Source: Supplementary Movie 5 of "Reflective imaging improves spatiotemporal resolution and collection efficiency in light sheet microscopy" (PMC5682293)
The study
The authors place samples on mirrored coverslips in a dual-objective light-sheet microscope (diSPIM), so that direct and reflected views are recorded together, then fuse the views computationally. They test the method on cultured cells and nematode embryos.

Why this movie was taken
It is a two-colour, subcellular test of the method in a live, otherwise untreated human osteosarcoma U2OS cell, transfected with two markers. Cyan is TurboGFP-Lck (plasma membrane, endocytic machinery and Golgi compartment); magenta is Tom20-mApple (outer mitochondrial membrane). The three panels show XY views of the same cell at 0, 1.1 and 3.7 µm depth (left to right), measured and viewed from the coverslip surface. Imaging used the 0.8/0.8 NA system, one two-colour volume every 5 s for 300 volumes; the printed clock (min:sec) runs from 00:00 to 24:55. The mitochondrial channel was corrected for bleaching. Scale bar 5 µm.

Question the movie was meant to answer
How do the labelled membranes and mitochondria behave over about 25 min, near to and farther from the coverslip?

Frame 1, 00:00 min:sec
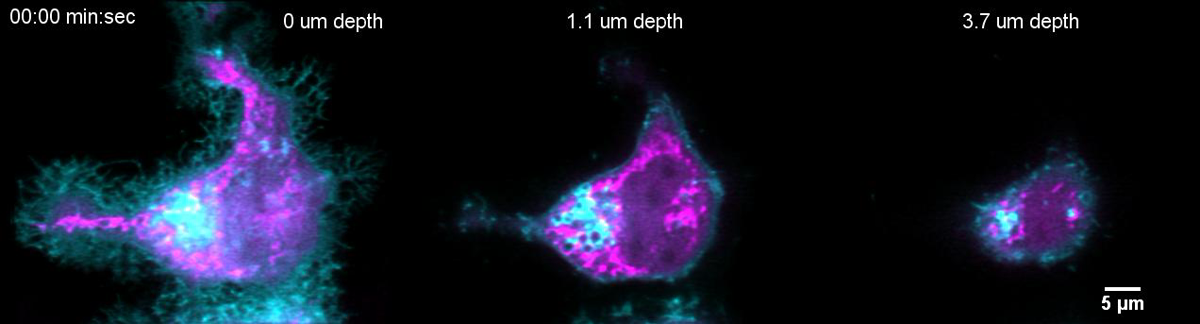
This U2OS cell is spread on glass, with two membrane systems labelled. Lck's lipid-modified N-terminus anchors TurboGFP to the inner face of the plasma membrane. In HeLa cells, Fyn, a relative of Lck, is trapped at the Golgi by palmitoylation and returns to the surface on vesicles [PMC5524651]. Tom20-mApple marks the mitochondrial outer membrane; mitochondria normally move along microtubules, divide and fuse. With no treatment, a volume every 5 s tests how this basal traffic and surface remodelling differ between the adherent base and the cell body.

At the start, the cell is attached and polarised, with two arms. At the coverslip its membrane forms a dense fringe of fine, branching processes, filopodia or retraction fibres, which a still cannot separate. Mitochondria crowd around the nucleus and line up along the arms, probably on microtubules. At 1.1 µm Lck thins to a cortical outline plus an intense juxtanuclear mass, probably Golgi and recycling endosomes. Round, Lck-rimmed vacuoles with dark lumens sit there, likely enlarged endosomes or macropinosomes. The nucleus carries a diffuse mApple haze, probably unimported or cleaved reporter, with darker patches that may be nucleoli; the mitochondrial cluster within its outline may occupy a nuclear indentation. At 3.7 µm the plane cuts the upper nucleus, with a few mitochondria and the Lck compartment beside it. Across the nucleus from that compartment lie an Lck-bright spot among mitochondria and, at the dome's edge, a faint Lck ring.

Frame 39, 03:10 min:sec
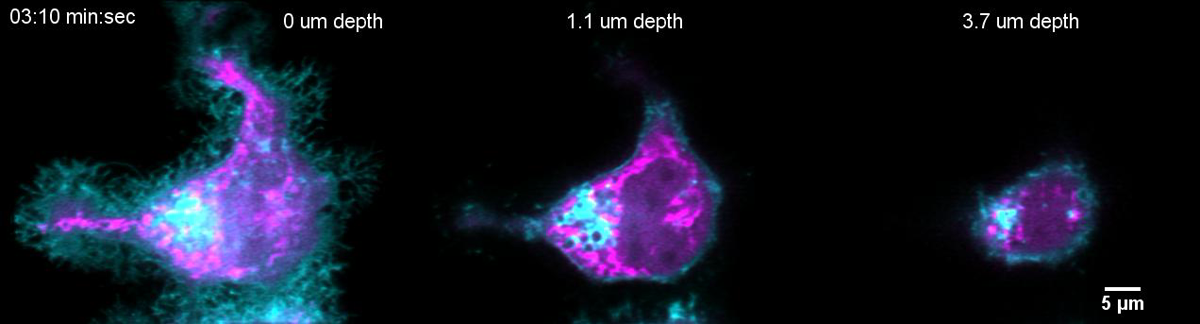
The cell keeps its attachments for these three minutes while its membranes and organelles rearrange inside it. At the base, the Lck-marked fringe reshuffles its finest branches but neither advances nor retreats overall. That fits processes anchored to the glass, although sampled frames cannot tell growth from sideways bending. The other arm begins to slim: toward its tip the mitochondria-filled band narrows, from about 3.6 to 3.0 µm where it meets the shaft. Higher up, a single process about 2.7 µm long juts from the dome at 01:30, frays by 02:05 and is gone by 02:25, probably a short-lived, actin-supported filopodium that retracted or swung out of the plane.

At 1.1 µm the juxtanuclear vacuoles stay put. The two largest lumens, about 1.2 and 1.0 µm across, keep their size and remain side by side, and a smaller one stays beneath them. The Lck mass around them also holds its place, as expected of a compartment near the centrosome. Mitochondria beneath the nucleus shift and regroup, and those within its outline become more elongated, while the side arm's track persists. This is probably local motor-driven movement, with fusion possible but unproven. The ring at the dome's edge remains, changing shape.

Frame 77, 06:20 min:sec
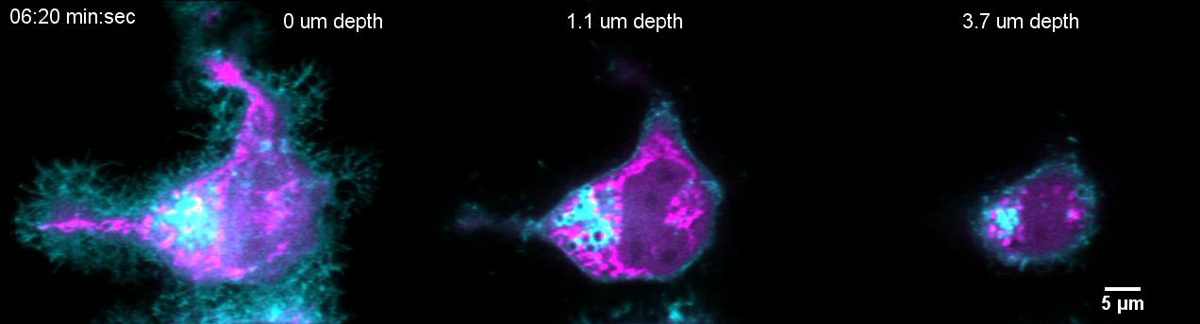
The other arm is pinching near its tip. The mitochondria-filled band narrows there from about 2.1 to 1.5 µm since 03:10, while Tom20 signal beyond it gathers into a denser knob. A gap free of Lck opens beside this neck where the arm's smooth edge had been, so the edge is withdrawing there, and strands left behind may be retraction fibres. Actomyosin tension is a likely cause, but nothing here reports it.

In the bay between the arms, one Lck-marked process lengthens from about 2 µm at 05:15 to at least 5 µm by 05:35, over bare glass, and at 06:20 it is still there at a different angle. A filopodium is likely; so fast a change may also include swinging down onto the coverslip. The fringe elsewhere keeps its footprint.

The juxtanuclear vacuoles persist, the two largest unchanged. At 3.7 µm the Lck-bright spot among mitochondria falls to about half its 03:10 brightness, probably by leaving the plane. The ring at the dome's edge stays, its lumen still only slightly darker than its rim. In the side arm a tip mitochondrion, separate at 03:10, now appears joined to the row, by contact, alignment or fusion. Two Lck patches at the base of the other arm stay in place.

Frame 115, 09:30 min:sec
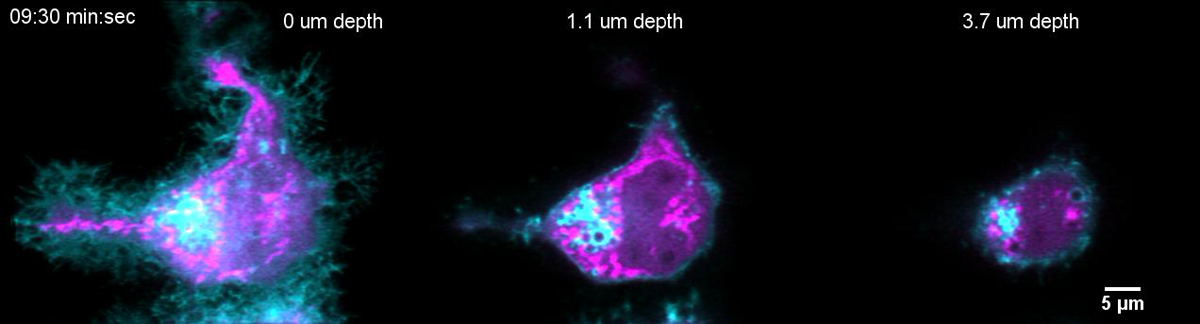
A membrane compartment at the cell's upper edge resolves into a clear vacuole. The Lck ring at 3.7 µm was already there, but between 06:20 and 07:30 its lumen darkens to about half the rim's brightness and the ring parts from the cortex, moving inward by roughly half a micrometre. The rim is about 1.9 µm across, its lumen about 1.1 µm. A surface pocket closing into a macropinosome could do this; so could a vacuole already inside the cell moving fully into the plane. No cup is seen closing.

The other arm's neck thins further, from about 1.5 to 1.1 µm, leaving the mitochondrial knob on a thin strand. In the bay, the probable filopodium lasts to about 07:55 and is gone by 08:15, giving it a life of under three minutes.

At 1.1 µm the two large juxtanuclear lumens stay unchanged, while a fainter one at the cluster's outer edge is lost by about 07:25. Near 09:30 a new Lck-bright spot sits just beneath the cortex on that side, either a carrier or one risen into the plane. The side arm's mitochondria look more beaded, and those within the nuclear outline rearrange into more angular branches. The fringe holds its extent, and the two Lck patches remain fixed.

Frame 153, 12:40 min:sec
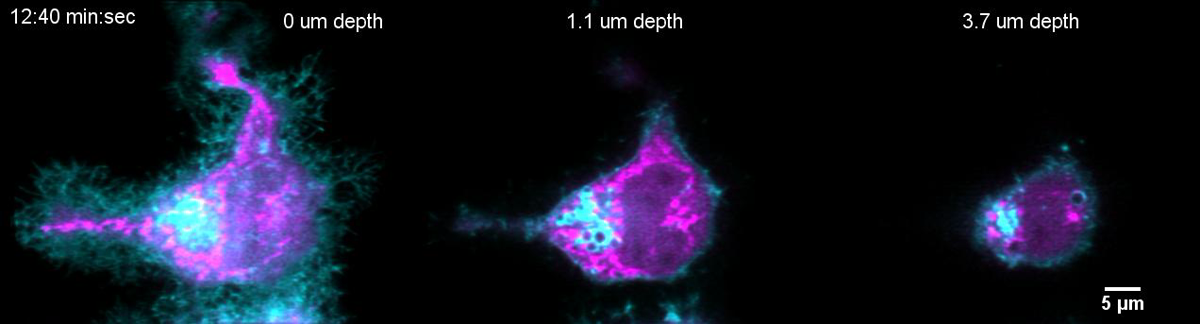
The vacuole near the top of the cell persists as a closed, stable compartment rather than a passing surface fold. At 3.7 µm its lumen stays about 1.1 µm across and grows darker, while its rim brightens only a little, so it has probably centred better in this plane. It keeps easing inward from the dome's edge. In macrophages, new macropinosomes shrink to about 20% of their volume within 15 min [PMC9203271]; this one shows no shrinkage so far, which argues against an ordinary maturing macropinosome.

The two large juxtanuclear lumens at 1.1 µm remain side by side with a smaller one below, none merging, although they touch or nearly touch. Close apposition is therefore not enough to make them fuse quickly.

The pinching of the other arm slows: its neck stays near 1.1 µm, but the base of its shaft narrows from about 7.4 to 6.7 µm, and the gap beside the neck clears further. At the base, two short mitochondria under the nucleus's edge lie in line, unchanged. Mitochondria at the nucleus's far side stay clustered with small rearrangements. The two Lck patches stay in place. The fringe holds its extent, so this is local withdrawal without migration.

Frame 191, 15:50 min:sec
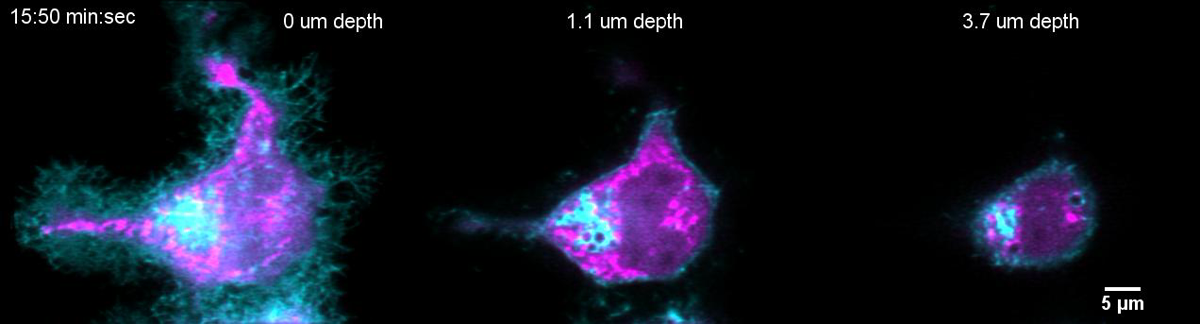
The cell's shape changes little in this interval while its organelles keep rearranging. The other arm's neck holds near 1.1 µm, so its pinching has paused. In the juxtanuclear cluster at 1.1 µm, the two large Lck-rimmed lumens stay separate and keep their size. Endosomes generally need tethers and SNARE proteins to fuse, but these vacuoles' identity and contact are unproven.

The vacuole near the top of the cell also keeps its size, with a lumen of 1.1 to 1.2 µm, and its position barely changes. Brighter arcs of Lck sit on its rim, perhaps membrane domains or small vesicles against it.

Of the two Lck patches at the base of the other arm, one fades from about 13:00 to half its brightness by 14:55 while its neighbour stays bright. It has either dispersed or left the plane, so these patches are not one shared, fixed structure.

At the base, the two mitochondria under the nucleus's edge form one continuous line of about 6.7 µm around 14:10, then look like two again at 15:50. Brief end-to-end contact or alignment explains this better than lasting fusion. In the side arm, the mitochondrion nearest the tip becomes separated from the row by about 15:00, through movement, tilting or division.

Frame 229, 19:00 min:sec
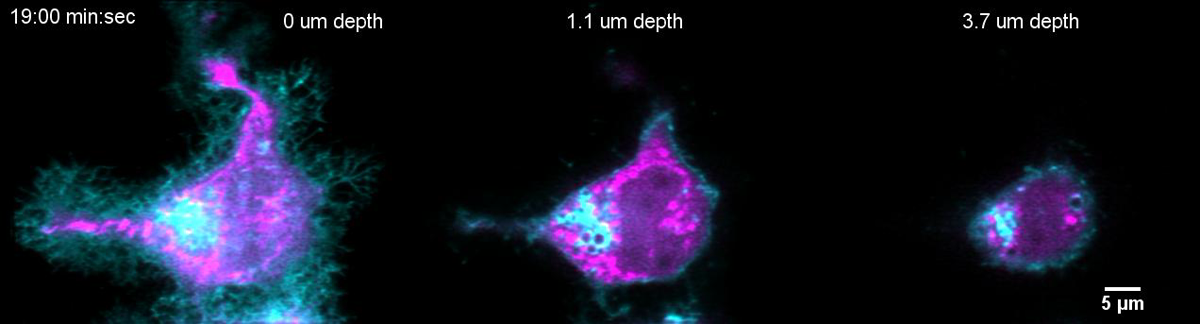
The other arm starts pinching again. Tom20 signal across its neck falls by about a fifth between 15:50 and 19:00, leaving a strand roughly 1 µm wide between the shaft and the mitochondrial knob. At 1.1 µm the mitochondria where this arm leaves the body no longer reach as far toward its tip, and the arm slims in that plane too. Cytoplasm and mitochondria are probably being sorted into the knob and the cell body as the arm between them thins, though three planes cannot trace them. The fringe around it stays in place, so adhesion outlasts the withdrawal.

The vacuole near the top of the cell is unchanged in size, with a lumen still about 1.1 to 1.2 µm across. It drifts a little farther from the arm. By 19:00 its brightest rim arcs lie on opposite sides of the ring, which alters its look without altering its diameter.

In the juxtanuclear cluster at 1.1 µm, the same Lck-rimmed lumens remain side by side, again without a merger. Mitochondria within the nuclear outline keep one round body apart while the rest stay joined in a branched group, with only small shifts. The faded Lck patch at the arm's base has not recovered.

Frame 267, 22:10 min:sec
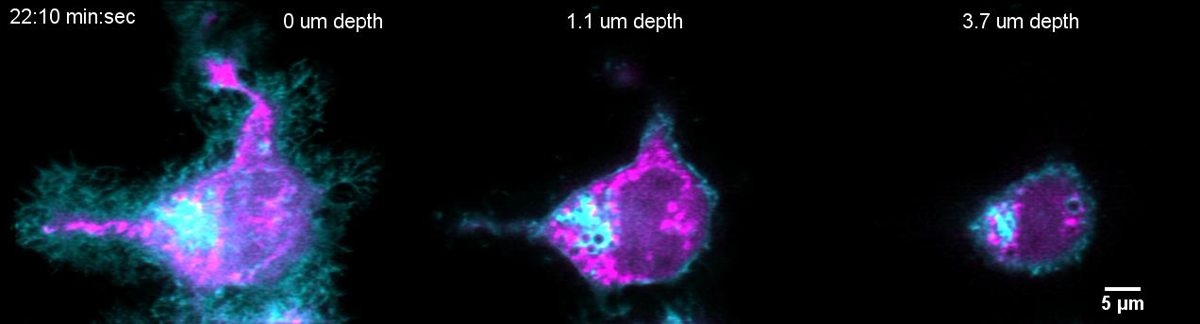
The other arm's neck narrows again, from about 1.1 to 0.8 µm, and becomes a fine Tom20-filled strand joining the cell to the mitochondrial knob. The shaft behind it stays several micrometres wide, so constriction is concentrated at one place. The knob does not grow measurably over this interval, and the strand remains continuous, so the tip is not cut off. The thinning fits continued local withdrawal of the arm's edge, with its adhesions on both sides still holding.

The vacuole near the top of the cell keeps a clear dark lumen of about 1.1 to 1.2 µm and an Lck rim throughout. This constancy fits a stable endosomal vacuole, but its origin is still unseen.

At the base, the two mitochondria under the nucleus's edge become one continuous line about 7 µm long by 20:35 and stay so. They probably settled end to end in this plane, perhaps along a microtubule, though fusion or stretching could contribute. In the side arm, the tip mitochondrion stays separate from the row, which shifts without a traceable division or fusion. The juxtanuclear lumens remain separate and unchanged in size, and the fringe holds its extent.

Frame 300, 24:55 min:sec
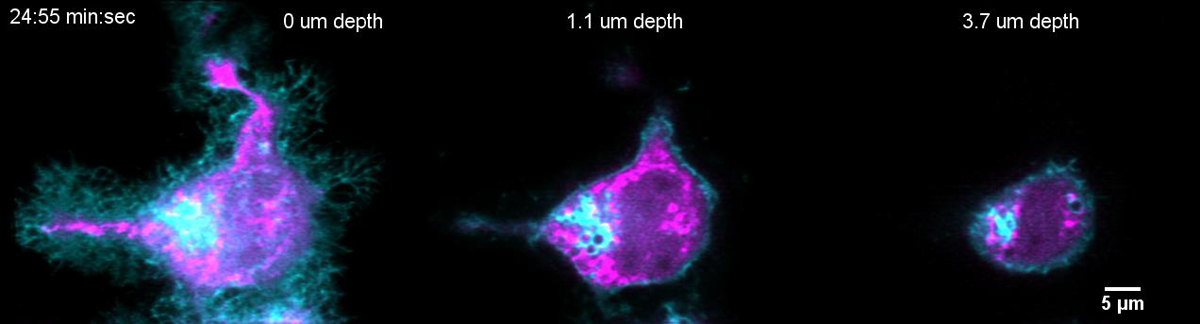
The cell ends with its attachments and fringe in place but with one arm reshaped. The other arm's neck has thinned from about 2.2 µm at the start to 0.7 µm, and it slows over these last minutes. It still joins the mitochondrial knob to the cell. Lasting, one-way narrowing sets this apart from the back-and-forth organelle movements.

The vacuole near the top of the cell persists at constant size. From about 23:00 an Lck-bright spot sits just outside its rim and is still beside it at 24:55, either a small endosome docking there or a thickened fold of the rim. Fusion is not visible.

At the base, the mitochondrial line under the nucleus's edge dims slightly but keeps its length of about 7 µm. A slow tilt out of the plane could dim it; whether the two mitochondria fused or only lie end to end remains open. In the side arm the row changes little and the tip mitochondrion stays apart. Within the nuclear outline at 1.1 µm, mitochondria open into thinner, partly looped shapes, through bending or regrouping. The two large juxtanuclear lumens and the one below them remain distinct.

Overall, organelle remodelling here is local, while the cell withdraws part of one arm without net migration.

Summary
This U2OS cell remodels its membranes and mitochondria locally while adhesion holds its footprint. Lck marks the surface and a juxtanuclear compartment, probably Golgi and endosomes. Tom20 marks mitochondria around the nucleus and along two arms, probably on microtubules.

The clearest one-way change is in the upper arm. Its mitochondria-filled neck narrows from about 2.2 µm at 00:00 to 1.1 µm at 09:30, pauses to about 15:50, and reaches 0.7 µm at 24:55. Tom20 signal across it falls to about a quarter, while signal in the tip knob rises by about a quarter. Around the arm, the fringe reshuffles fine branches without net advance; the Lck footprint at the coverslip shrinks only about 3%. A dome process lasts from 01:30 to about 02:25, and a probable filopodium over bare glass from about 05:30 to 08:00. The main juxtanuclear vacuoles persist side by side at constant size throughout. An Lck ring at the dome's edge, faint from 00:00, resolves into a clear vacuole between 06:20 and 07:30 and lasts to the end. Side-arm and nuclear-side mitochondria regroup. Of the two Lck patches at the upper arm's base, one fades from about 13:00.

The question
Partly answered. At the coverslip, Lck-marked membrane forms a dense, branching fringe that stays in place while one arm thins inside it, and mitochondria keep their tracks while changing form (compare 00:00, 12:40 and 24:55). At 1.1 µm, the surface is a thin cortex; the large vacuoles are strikingly stable, and perinuclear mitochondria change most. At 3.7 µm, the dome, upper nucleus, Lck compartment and a few mitochondria remain, with one persistent vacuole. The movie does not establish fusion, fission, macropinocytosis or motor-driven transport, because three planes cannot separate these from vertical movement.

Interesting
1. The upper vacuole keeps a lumen of about 1.1 to 1.2 µm from 07:30 to 24:55 while moving about 2 µm inward and away from the upper arm. Macrophage macropinosomes shrink to about 20% of their volume in 15 min [PMC9203271], so an ordinary maturing macropinosome is unlikely. The companion view of the same cell (Supplementary Movie 6) shows an Lck-bright compartment near this site from 00:00, which favours an existing endosome, perhaps swollen by Lck overexpression. Persistence is clear; identity is uncertain. Add fluid-phase dextran, image Rab5 and LAMP1, and trace it through the full volumes.

2. The upper arm pinches at one place, leaving mitochondria in a compact knob at the tip, joined by a thin strand. The companion view also shows this thinning, so it is not just one plane. Local actomyosin contraction or a loss of adhesion could cause it, and the narrow neck may then trap mitochondria; I am guessing at both. Inhibit myosin II, label paxillin and microtubules, and photoactivate tip mitochondria.

3. Mitochondria stay clustered within the nuclear outline throughout. A nuclear indentation would explain this; I am moderately confident. Label the lamina and view the volumes side-on.

